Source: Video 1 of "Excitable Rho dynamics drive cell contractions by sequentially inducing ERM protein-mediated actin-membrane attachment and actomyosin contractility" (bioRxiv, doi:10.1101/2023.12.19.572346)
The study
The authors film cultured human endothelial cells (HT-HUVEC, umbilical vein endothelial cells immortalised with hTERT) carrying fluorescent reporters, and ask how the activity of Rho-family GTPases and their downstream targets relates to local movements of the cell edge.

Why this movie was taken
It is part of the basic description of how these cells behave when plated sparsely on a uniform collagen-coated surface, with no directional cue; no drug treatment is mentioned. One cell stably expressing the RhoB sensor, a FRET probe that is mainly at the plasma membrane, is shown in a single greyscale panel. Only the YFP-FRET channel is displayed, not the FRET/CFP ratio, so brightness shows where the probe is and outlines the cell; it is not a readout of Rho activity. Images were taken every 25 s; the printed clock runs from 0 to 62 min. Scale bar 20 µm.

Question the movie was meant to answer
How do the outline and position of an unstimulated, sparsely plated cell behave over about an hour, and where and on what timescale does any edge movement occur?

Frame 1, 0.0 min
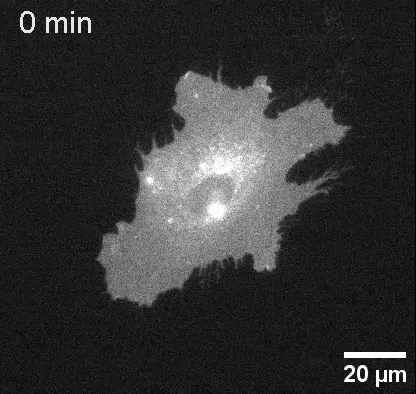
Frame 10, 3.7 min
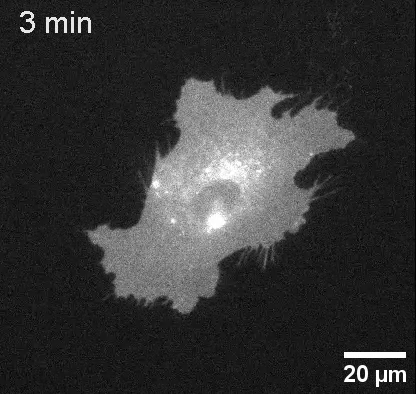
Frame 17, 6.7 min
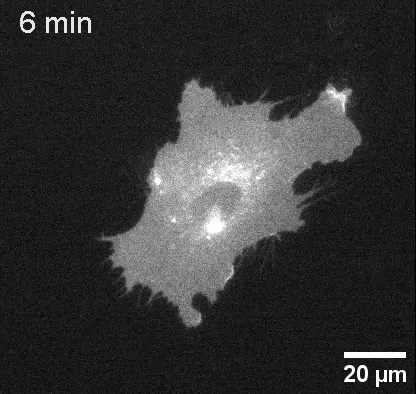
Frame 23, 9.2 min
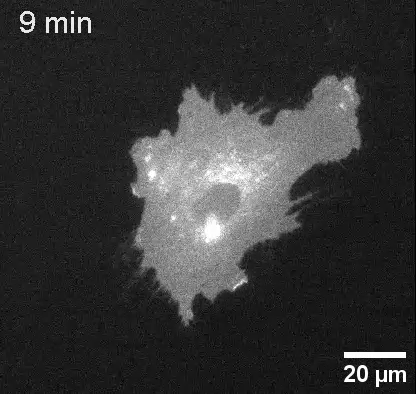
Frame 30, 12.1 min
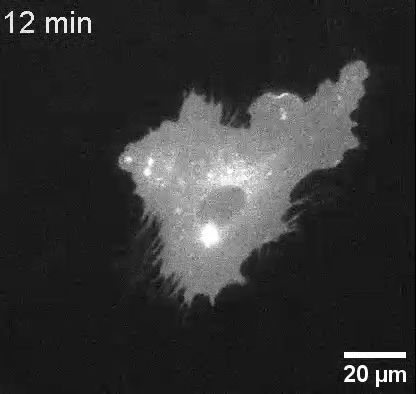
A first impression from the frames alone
The left flank re-advances each time its edge has drawn back to a bright peripheral membrane spot. Frames: a bright spot, often in a hazy patch, is present near the left flank in nearly every sampled frame. It lies at or almost at the edge at 0-6.7, about 17.5-22.9, 33.3-37.0 and 52.8-55.3 min. Each period is followed by new protrusion at or next to it (about 7.1, 23.3, 37.4 and 55.8 min). At 56.6 min the new lobe surrounds the spot. Known: endosomes can deliver Rac, integrins and membrane to the edge, and RhoB occurs on endosomes. Inference: the spot could be a long-lived endosomal station that restarts protrusion when the edge reaches it. It could also simply mark a thick or well-anchored place where retraction stops. The notes treat each episode separately. There are only four episodes, and the spot briefly doubles or changes shape, so its identity through the hour is not proven.

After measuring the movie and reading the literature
Cell flank re-advances beside a passively carried bright spot
In one cell, the left edge drew back to a bright spot and re-advanced in 4 of 4 approaches in an hour, but the spot moved with the edge and other spots did not mark where new protrusions began (0 of 56 onsets within 3 µm), so it looks more like a passenger than a trigger, which no experiment here tests directly.

The first reader saw that the left flank of an unstimulated endothelial cell draws back to a bright spot and re-advances. This holds for 4 of 4 approaches by one spot in one cell. Neither displacement of the spot nor organelle labelling can be done with these movies, so cause and identity are untested.

The spot can be followed through all 150 frames with one missed detection, although it pairs and merges with a neighbour between about 9 and 15 min and is blurred by compression soon after. The distance from spot to edge falls to about 2, 3, 2 and 2.3 µm at 5, 20, 34 and 55 min and recovers to 5-8 µm each time. Retracting edge near the spot later advanced further than retracting edge elsewhere.

The causal reading does worse. The spot's inward and outward motion follows the local edge, with correlation 0.71 at no lag and stronger with the spot trailing than leading. Contact does not promptly restart protrusion, since the edge waits there for minutes. Only the third and fourth re-advances start close to the spot. The first gains mostly about 10 µm above it, and the second spreads up from below. A further large advance, at 42-48 min, came without contact. Across the cell, 1 of 56 protrusion onsets lay within 3 µm of a persistent spot, about as chance predicts, and none once this spot is left out.

Some results go against a mere passenger. Virtual points in the same cell were turned back from in 34-43% of resolved approaches, so four of four would be expected by chance only about 1-3% of the time, though the spot was chosen after the fact. Other spots turned the edge back in 0 of 3 approaches. Two other cells gave too few approaches to test.

Video 8 is the same cell with the Rho ratio. A 2-5 µm ring around the spot has a lower ratio than the rest of the cell in every frame, and than all matched patches in 90% of frames. It could be true low Rho activity. More simply (inference), a compartment with quenched YFP or blue autofluorescence, and its haze, lowers the ratio. Ring ratio and edge velocity are anticorrelated (-0.67), as the paper's Rho-retraction coupling predicts, so the ring may still carry some Rho signal.

The paper reports the cycles and plots this cell's edge; in the parts I read there is no mention of the spot. Endosomes placed at an edge can start protrusions in cancer cells, so the idea is reasonable, but this movie does not support it. The best reading is a passively carried, endolysosome-like body beside an ordinarily cycling flank, at about 65%.

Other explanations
1. Mechanical stop: a thick or anchored place ends retraction. About 15%. For: the edge never passes the spot, and its minimum distance stays near 2-3 µm. Against: the spot yields, moving inward about 8 µm in x at 14-19 min and up about 10 µm after 50 min. A body inside the cell cannot be passed without leaving the cell, so the floor is partly geometric. Needed test, not possible here: adhesion or thickness imaging.
2. Endosomal station that restarts protrusion. About 10%. For: 4 of 4 contacts turned back; episodes 3 and 4 start close by; Rab25 endosomes moved to the edge can start protrusions in another cell type. Against: waits of minutes, remote starts in two of four episodes, no enrichment of onsets at other spots (0 of 56), and the spot follows the edge. Needed test, not possible here: displacing the spot.
3. A low-Rho zone travelling with the spot favours re-protrusion. About 10%. For: in Video 8 the 2-5 µm ring around the spot has a lower ratio than the rest of the cell in 150 of 150 frames, and lower than all 25 matched patches in 90% of frames. Against: YFP there is 1.2 times the comparison region, so haze may lower the ratio, and the ring is low during retraction too (index 0.20, against 0.07 in protrusion and about 0.50 elsewhere). Needed test: a sensor-dead probe in the same kind of spot.
4. Segmentation, drift or compression artefact: rejected for episodes 1, 3 and 4. Episode 2 lies in heavily compressed frames, but the lobe is plain by eye.

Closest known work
Nearest mechanism, passages opened: PMC12227070. Magnets placing Rab25 recycling endosomes at the edge of ovarian cancer cells start actin protrusions, even in a retracting region. Same: compartment near edge followed by protrusion. Differs: many small Rab25 vesicles, cancer cells, causal manipulation; here one large unidentified body and no manipulation.
Nearest system, passages opened: PMC11378911, the published version. Same cell type and movie; cycles described as random, Rho low in protrusion and high in retraction. The passages returned say nothing of a peripheral compartment.
What is left as new: only the description of one spot with 4 of 4 turn-backs in one cell, and a low-ratio ring that travels with it; no new mechanism.
Abstracts only: PMC3376739, RhoB loss impairs Rac-mediated spreading and lamellipodium extension; PMC5852563, RhoB on plasma membrane, endosomes and multivesicular bodies; PMC5469940, peripheral APPL1/RAB5 endosomes held to cortical actin by myosin VI, in line with a spot that moves with the cortex; PMC8942371 and PMC10724141, Rac and Rho timing in protrusion-retraction cycles, which explains reversal without an organelle.

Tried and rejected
First onset-to-spot test used centres of gained area outside the edge and so inflated distances; replaced by onset footprints on the edge, which still merges neighbouring gains: episode 2 has no separate onset near the spot. Fixed virtual points alone were an unfair null because the spot moves; repeated with points riding with the edge. In Video 4 fixed virtual points turned back in 37% of resolved approaches and in Video 2 in 14%. Looser test on other Video 1 spots: share advancing more than 1.5 µm ranged from 0 to 0.89, so some other spots were also followed by advance. Mean forward edge velocity hardly depended on spot distance (0.31 µm/min below 2.8 µm, 0.15 above 7 µm). Video 2 long tracks lay mostly at the very edge and gave no approaches. The ratio scale was recovered from display colours with an approximate colour table, so values are ordinal positions, not FRET/CFP.

